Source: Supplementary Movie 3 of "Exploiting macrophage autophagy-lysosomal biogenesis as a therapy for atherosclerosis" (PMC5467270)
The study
The authors study the autophagy–lysosome system of mouse macrophages in relation to atherosclerosis. They compare control macrophages with macrophages overexpressing TFEB, a transcription factor for autophagy and lysosomal genes, and also test the sugar trehalose.

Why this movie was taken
It is the control-genotype movie of a pair; the other shows TFEB-overexpressing cells under the same treatment. The cells are cultured thioglycollate-elicited mouse peritoneal macrophages expressing GFP-LC3 (green; LC3 is an autophagosome coat protein), without the TFEB transgene. They are incubated in 200 nM bafilomycin, an inhibitor of lysosomal degradation. Live confocal imaging at 37 °C and 5% CO2, one image every 30 s for about 20 min (40 frames); according to the methods, drug was added after the first image, which serves as the baseline. Single panel, one colour; no clock or scale bar is printed and the pixel size is not given.

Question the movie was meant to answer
Does the amount or distribution of the GFP-LC3 signal in control macrophages change during bafilomycin incubation, and if so, when and how?

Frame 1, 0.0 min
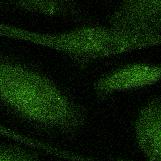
These macrophages keep most of their GFP-LC3 as a soluble cytosolic pool, the expected state of cells with modest basal autophagy. From other work, LC3-I is conjugated to phosphatidylethanolamine on growing autophagosomes, turning diffuse GFP into puncta. After fusion with lysosomes, LC3 on the outer membrane is recycled, while LC3 trapped inside is degraded and its GFP is quenched by acid. Puncta therefore reflect a balance between formation and clearance.

Bafilomycin blocks the V-ATPase, so lysosomes lose acidity and hydrolase activity, and autophagosome-lysosome fusion can also fail. If these control cells have autophagic flux, LC3-positive structures should accumulate; relief of acid quenching could add signal without new autophagosomes.

In this pre-drug baseline, the spread, spindle-shaped and oval macrophages show hazy GFP-LC3 throughout their bodies and thin extensions, with no clearly excluded nucleus, consistent with soluble GFP-LC3 also entering nuclei. The cells differ in brightness, probably through reporter level, thickness or focal position. Only a few candidate puncta stand out, such as a compact spot in the large oval cell and a small patch in a cell at the field's upper edge. Pixel noise makes single specks unreliable, so persistence across frames will decide which are autophagosomes.

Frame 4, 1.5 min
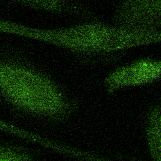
In the first minute or so after bafilomycin, these macrophages still hold most of their GFP-LC3 in the diffuse cytosolic pool, with no field-wide rise in puncta. One focus now looks real: near the upper margin of the bright spindle-shaped cell, a spot faintly present at baseline becomes clearer by 0.5 min and persists. The compact spot in the large oval cell also persists, though weaker, so both are plausible autophagosomes. The patch in the cell at the upper field edge has faded.

Lysosomes probably need several minutes to lose their acidity, so the brighter focus is more likely a pre-existing LC3 structure moving or coming into focus than blocked clearance. A small GFP-poor area in the same cell may be a vacuole excluding cytosol.

The free end of this spindle cell and the margin of the rounded cell below it draw back, consistent with ordinary macrophage motility, although a focus shift after drug addition could contribute.

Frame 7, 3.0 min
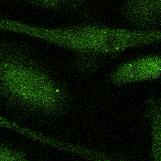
A few LC3-positive structures are becoming distinct in these macrophages, while most GFP-LC3 stays diffuse. In the large oval cell, the compact spot already present before the drug, weak at 1.5 min, is sharp by 2.0 min and brighter than at baseline by 3.0 min. Its persistence and compactness fit an autophagosome, but one that bafilomycin did not create. The long cell above keeps a spot at its lower margin throughout and gains a weaker neighbour by 3.0 min.

LC3 recruitment to a growing autophagosome could explain the brightening, as could early relief of acid quenching or movement into the focal plane. With so few puncta this early, it is not yet evidence of blocked clearance. In the bright spindle cell, the upper-margin focus shifts away from the free tip and is no longer distinct by 3.0 min, while a separate focus nearer the tip appears at 2.0 min and persists.

The long cell also shows a clearer GFP-poor area, probably a vacuole. The spindle cell loses the small foot at its tip between 2.5 and 3.0 min, and the oval cell's outline narrows as its haze dims, consistent with retraction or a focus shift.

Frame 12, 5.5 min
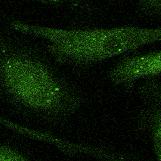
Two macrophages, the oval and spindle cells, are beginning to carry more LC3-positive structures, although most GFP-LC3 remains diffuse and the field as a whole gains little. The oval cell keeps its marginal punctum throughout, and from 3.5 min gains weaker companions at the same end that vary but recur through 5.5 min; another spot persists at its opposite end. The bright spindle cell shows two foci near its tip at 3.5 min, weak at 4.0 min and clear again from 4.5 min, with a weak third by 5.0-5.5 min. The upper one is the focus that arose near the tip about 2 min, not the earlier focus deeper in the cell, which does not return.

Continued autophagosome formation with slowing clearance would explain this, and loss of lysosomal acidity could also unquench GFP already inside autolysosomes. The rise is only a few puncta per cell, so a focus change could contribute.

The long cell retains one lower-margin punctum, but its weaker neighbour is lost. Its thin tail withdraws, especially after 4.0 min, while its body broadens, consistent with retraction during motility.

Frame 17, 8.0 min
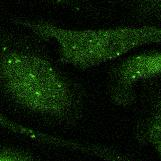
The macrophages now accumulate LC3-positive structures more clearly. In the oval cell, puncta roughly double by 6.0-6.5 min, then mainly brighten and enlarge until 7.5 min. They spread beyond its ends into the body: one interior focus persists from 6.0 min and another sharpens at 6.5 min, while the pair at one end strengthens; by 8.0 min several foci at the opposite end have dimmed. The bright spindle cell shows three clear foci from 6.0 min, the third weaker by 8.0 min, and the thin process below the oval cell gains a persistent, brightening focus.

The oval cell's optical section widens by about a quarter over the same minutes, so some of its puncta may have entered the focal plane. Gains in the spindle cell and process make that a less complete explanation. Continued formation with failing clearance fits, but GFP unquenching in autolysosomes could contribute, especially to brightening. Some foci enlarge or look double, perhaps through clustering. The cytosolic pool remains dominant.

The long cell responds less, keeping its marginal punctum with a few weak interior candidates, as its tail thins further. The spindle cell extends a faint lobe, probably a thin lamella.

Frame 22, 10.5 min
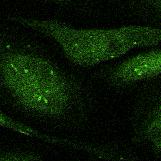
The macrophages hold on to their LC3-positive structures but gain few new ones, so this interval shows more rearrangement than accumulation. In the oval cell, one marginal punctum persists throughout. A deeper focus enlarges by 9.5 min and by 10.5 min resolves into a ring-like spot beside an elongated neighbour. The pair at the opposite end loses one member to haze, while the other stretches into a weak row. In the bright spindle cell, the separate foci gather into a tight cluster by 10.5 min.

Undegraded autophagosomes and autolysosomes, probably carried along microtubules, may be clustering or tethering. The ring could be a larger vesicle with LC3 on its membrane, but one noisy frame cannot establish this.

The response remains uneven. The long cell's marginal punctum fades as another, in its narrower part, sharpens, and the thin process's focus dims from 9.0 min; movement out of focus could explain both losses. The spindle cell withdraws its faint lobe by 9.5 min, as expected of a transient lamella.

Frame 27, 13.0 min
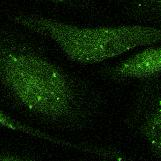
The macrophages retain their LC3-positive structures and keep moving them, with modest gains in cells that had lagged. The long cell carries a lower-margin punctum toward the broader body until 12.5 min, then part of the way back by 13.0 min. It gains an upper focus clear by 12.5 min and another beside the GFP-poor area by 13.0 min. A cell partly in view below the spindle cell shows puncta from 12.0 min, although more of its body also comes into view, so entry into the imaged plane could contribute.

In the oval cell the total changes little: the right-hand marginal punctum persists, the deeper pair separates, and foci appear near the margin by 12.5 min. The spindle cell keeps its cluster as bright foci, drawn into a row at 12.5 min, then loosened, with a weak patch near its tip at 13.0 min. Tethering, if present, is therefore reversible, and the back-and-forth movement suggests that microtubule transport continues despite blocked clearance. The ring-like spot did not persist, so noise or overlapping vesicles may explain it. Most LC3 remains cytosolic.

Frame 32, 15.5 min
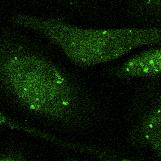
The macrophages accumulate LC3-positive structures again, now mostly as larger, brighter foci. In the oval cell, the right-hand marginal punctum gains a neighbour at 13.5 min, and the two persist, ending as an irregular cluster. The focus below them brightens and moves outward to the margin, while another at the lower-left margin enlarges from 13.5 min. The deeper focus breaks into weak spots and fades, so the gain is not uniform.

The spindle cell changes most: its cluster gives way to several separate, strong foci by 14.5–15.5 min as its tip draws back, and the area of its puncta roughly doubles. Its cytosolic haze hardly changes, so the LC3 gathered on these structures is still a small share of the cell's pool. The partly visible cell below keeps two or three bright puncta, making its earlier gain more credible.

Continued formation without clearance, plus clustering or fusion of undegraded vesicles, probably explains the enlargement; unquenching may add brightness. The long cell still lags, retaining a brighter upper-margin focus but losing interior ones.

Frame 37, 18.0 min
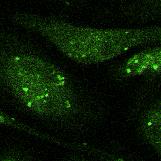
Both responsive macrophages keep accumulating LC3-positive material, the oval cell by adding interior foci and enlarging existing ones, the spindle cell mainly by enlarging the strong foci it has. The oval cell's right-hand marginal cluster grows into a multi-lobed patch by 16.5 min and persists, and the focus near its left margin strengthens steadily. A faint interior row appears at 17.0 min, separates into several puncta by 17.5 min and is brighter and partly joined at 18.0 min. Such a rapid appearance could reflect new autophagosomes, but also transport of existing ones into the focal plane. The lobed patches suggest undegraded vesicles crowd together without fully fusing.

The area of puncta rises by about 60% in each of these cells; in the spindle cell their number does not rise and some are drawn together by 18.0 min, which fits clustering plus added LC3. Other cells gain little: the long cell's lower-margin punctum brightens as its upper one fades, and the partly visible cell is left with one bright punctum.

The oval cell's cytosolic haze falls by only a few percent, as does that of the little-responding long cell. Bleaching or focus could explain so small a loss, and it does not show LC3 moving from cytosol onto membranes.

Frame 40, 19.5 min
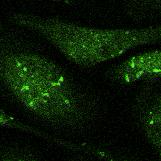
The macrophages end the movie still carrying their LC3-positive load, with rearrangement now outweighing new accumulation. In the oval cell, the right-hand cluster loosens and by 19.5 min strings inward as a chain, while the interior row gathers into a shorter clump. A second focus near its upper-left end, faint at 18.5 min, strengthens through 19.5 min, a modest gain. The spindle cell's strong foci persist but stretch, the one at its lower margin into a streak. Undegraded vesicles are probably being pulled along microtubules or lined up in chains; movement during the scan could also elongate them.

The long cell's punctum slides along its lower margin toward the broader body and weakens, and the partly visible cell gains a second punctum.

Overall, these control cells went from few puncta to many large foci in the responsive cells, gradually from about 3.5 min and strongest after 13 min. This fits basal flux with blocked clearance, though unevenly, and much LC3 remains diffuse.

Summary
These macrophages keep LC3 mainly as a soluble cytosolic pool and move a fraction onto autophagosome membranes, which lysosomes normally clear. Bafilomycin blocks lysosomal acidification and, in other work, autophagosome-lysosome fusion (PMC4428688), so continued formation should leave LC3-positive structures undegraded. At 0 min GFP-LC3 is diffuse, with few candidate puncta; one in the oval cell predates the drug and brightens by 3.0 min. The oval and spindle cells gain a few puncta from about 3.5 min. The area of puncta across the field more than doubles between 5.5 and 7.5 min, then stays level to about 13 min while cells mostly move and regroup these structures. From about 13.5 min the oval and spindle cells build larger, brighter foci, and the area roughly doubles again by 18 min. By 19.5 min these include lobed clumps and chains, while the haze has hardly changed. The long cell stays mostly diffuse. Blocked clearance of ongoing basal autophagy is the likeliest explanation. LC3 conjugation to endolysosomes is less likely, because bafilomycin blocks that pathway in other work (PMC9082624). GFP unquenching, clustering and focus shifts may contribute, especially at 5.5–8 min, when the oval cell's optical section also widens.

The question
Yes, the distribution changes in these control cells: some GFP-LC3 gathers from nearly uniform haze into puncta, then larger foci and clumps. The rise is uneven and comes in two steps, slight at 3.5–5.5 min, clear by 7.5 min and strongest after 13 min. Compare 0 and 3.0 min with 10.5, 15.5 and 19.5 min. Total GFP-LC3 does not rise, and after about 8 min the haze falls by only a few percent, in the long cell as much as in the oval one. The companion movie of control cells in plain medium keeps sparse, moving puncta and gains only a few late, so time and imaging alone do not readily explain the large accumulation here. The movie answers when and how the distribution changes fairly clearly, but the cause only partly: it has few cells, one focal plane and no lysosome marker. It cannot by itself show how TFEB alters the response.

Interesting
First, neighbouring cells respond unequally: at 19.5 min the oval and spindle cells hold many large foci, the long cell only a few small ones. Basal autophagic flux may differ between cells. The difference is clear here, its cause uncertain. Tracking many cells in full z-stacks, with reporter level measured and a tandem mCherry-GFP-LC3 reporter, would test this.

Second, foci gather, loosen and form chains, and one in the long cell moves back and forth along the margin, which suggests reversible tethering or transport along shared tracks rather than complete fusion. I am moderately confident of the regrouping, less of the mechanism. Faster, higher-resolution imaging with LAMP1 and tubulin labels, with and without nocodazole, would separate these.

Third, the oval cell's foci shift between interior and margin: interior foci are prominent from about 6.5 to 12 min, the brightest sit near the margin at 14–16 min, and interior clumps build again from about 17 min. Vesicles may be carried both ways, new ones may form inside, or the focal plane may cross different layers around the nucleus. Confidence is low because focus matters. Volumetric tracking with a nuclear label and dynein inhibition would help.

